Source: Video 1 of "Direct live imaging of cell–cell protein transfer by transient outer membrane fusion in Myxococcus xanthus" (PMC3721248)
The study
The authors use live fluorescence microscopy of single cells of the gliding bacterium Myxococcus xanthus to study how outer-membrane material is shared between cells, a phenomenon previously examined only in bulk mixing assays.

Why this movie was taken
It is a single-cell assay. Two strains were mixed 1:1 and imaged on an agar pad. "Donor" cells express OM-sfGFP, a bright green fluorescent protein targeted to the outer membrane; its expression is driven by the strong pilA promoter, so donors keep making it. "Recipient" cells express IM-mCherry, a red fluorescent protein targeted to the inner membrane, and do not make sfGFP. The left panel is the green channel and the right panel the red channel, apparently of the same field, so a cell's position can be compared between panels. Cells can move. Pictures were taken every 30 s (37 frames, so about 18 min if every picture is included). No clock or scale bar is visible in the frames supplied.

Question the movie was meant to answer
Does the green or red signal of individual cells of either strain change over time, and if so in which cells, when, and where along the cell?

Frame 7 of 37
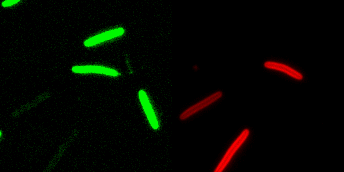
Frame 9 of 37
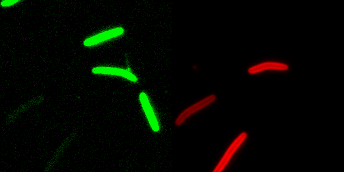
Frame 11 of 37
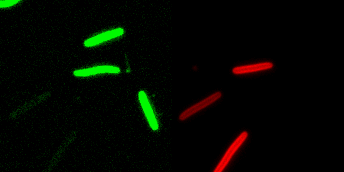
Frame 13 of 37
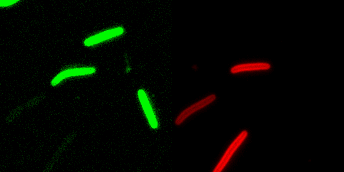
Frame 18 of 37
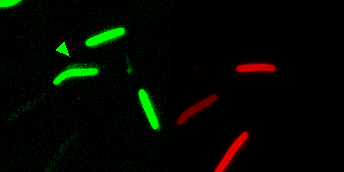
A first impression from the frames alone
SfGFP gain starts late in a long pairing, rises for minutes, then levels off far below the donor. Frames: side-by-side pairing begins around frame 7. The recipient's exposed body is still unlabelled at frame 11, a haze appears at frame 13, and the label rises until about frame 30 and then holds. Throughout, the recipient stays much dimmer than the donor. Knowledge: a lipoprotein free in a fused outer membrane should mix between two short rods quickly, so open fusion predicts fast approach to equality. Inference: transfer may need a slow or rare triggering step (onset follows the donor overtaking the recipient), then pass through a narrow or intermittent junction that closes. Bleaching balanced by slow influx, or a donor fraction that cannot move, could also give the plateau.

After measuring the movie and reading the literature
Green protein enters neighbour minutes after contact
In one pair of bacteria lying side by side, a green surface protein began to cross about three minutes after they seemed to touch and then built up slowly, as the paper already plots; the claimed levelling-off is not established.

What could not be shown comes first. The levelling-off fails a robustness check, there is one pair, the donor is clipped, and no test of the cause can be run on these files.

Two gliding cells come side by side at frames 6-7 and stay so to the end. One carries a bright outer-membrane lipoprotein; the other has none.

The delay is real in this pair (1 of 1). At frames 9-11 the recipient's exposed body is as dark as background at the same distance from the donor. With glare from the donor's opposite side subtracted, the recipient's far flank is near zero until frame 12 and jumps at frame 13, in 9 of 9 combinations of registration and threshold. That is about 3 min after apparent contact; true membrane contact might be later. Label then climbs about 4 units per minute and spreads from the overlapped end. The paired donor loses saturated pixels while two of two isolated donors do not, although it partly recovers by the end. Two of two bystander recipients stay constant.

The plateau is weak. In frames 31-37 the pole slope is near zero, but in frames 28-37 it is 4.2-5.2 units per minute in all six usable settings, as steep as before. The flank decelerates; the pole does not clearly do so. The recipient is dimmer than the donor, but by how much cannot be read from this movie.

The best reading is membrane fusion that opens after a delay, followed by slow flow. Video 2 agrees in part: one pass of two transferred. It also disagrees: that transfer took one or two frames, so slow flow is not general. DiO's faster sharing and the lack of sfGFP exchange through tubes favour a restricted junction; free diffusion of crossing particles in a later preprint does not. The assumption that mixing must be quick is insecure, since FRAP inside one cell takes about a minute.

The source paper already plots the delay, rise, donor loss and unequal levels for this pair (Figure 2A,B; Figure 2-supplement 1B), with the recipient still rising at the last point, and reports about a third of donor fluorescence after 12 min. It does not discuss the lag. A DiO recipient that levels far below its donor, around tube rupture, is in Figure 4E. Later work orders contact, receptor clustering and transfer.

Verdict: lag and rise confirmed but already in print; plateau not established; mechanism untested.

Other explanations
1) Donor glare makes the rise: rejected (<5%); equal-distance glare is flat or falling and the remote pole rises 6.5 to ~60.
2) True membrane contact begins later than apparent contact, so there is no lag: ~25%; not testable at this resolution. A much slower early leak: ~10%; uptake at the later rate from frame 7 would have shown at frames 9-11.
3) No plateau, still rising or noise in a 3-min tail: ~50%; the pole slope for frames 28-37 is undiminished and the paper's curve is still rising at its last point.
4) Gradual approach to a shared level: ~20%, from the flank's exponential fit.
5) Bleaching balances influx: ~15%; isolated-donor halo falls only ~10%, but sfGFP bleaching cannot be corrected in clipped data. The paper does see bleaching of DiO after a tube breaks (Figure 4E).
6) Immobile donor fraction: ~10%; FRAP to ~0.57 allows it, but DiO also stops at ~0.6.
7) mCherry bleed-through: rejected; recipient green starts at background while red is steady, 192 to 184.

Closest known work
PMC3721248 (source; opened): nearest; same pair, lag and rise plotted. Left over: only the unestablished 3-min tail. PMC6626042 (opened, passages): TraA foci within 30 s of contact, then cargo transfer 'shortly after'; same ordered steps, no cargo lag or plateau in passages read. PMC12045341 (opened; preprint): cargo crosses by free diffusion, fusion has an energy barrier, sliding proposed as trigger; no minute-scale pair trace in passages read. PMC3325183 (abstract only): TraA and TraB needed in donor and recipient.

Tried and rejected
Whole-recipient mean: donor glare reaches 119 at frame 8, before transfer. Remote pole for timing onset: too few pixels at frames 7-8 and 12-13. Donor/recipient ratio: clipping. Plateau: failed the window and threshold check; 3 of 9 settings (threshold 110) left too few or erratic pole pixels and were not used for the pole. Sliding as trigger: donor reverses at frames 11-15, near onset, but one event cannot test it. Frame duplication: none; inter-frame differences 1.0-2.1. Arrowhead excluded; later calls sampled recipient pixels only. Paired-donor halo: cell curvature changes, so not used as proof.

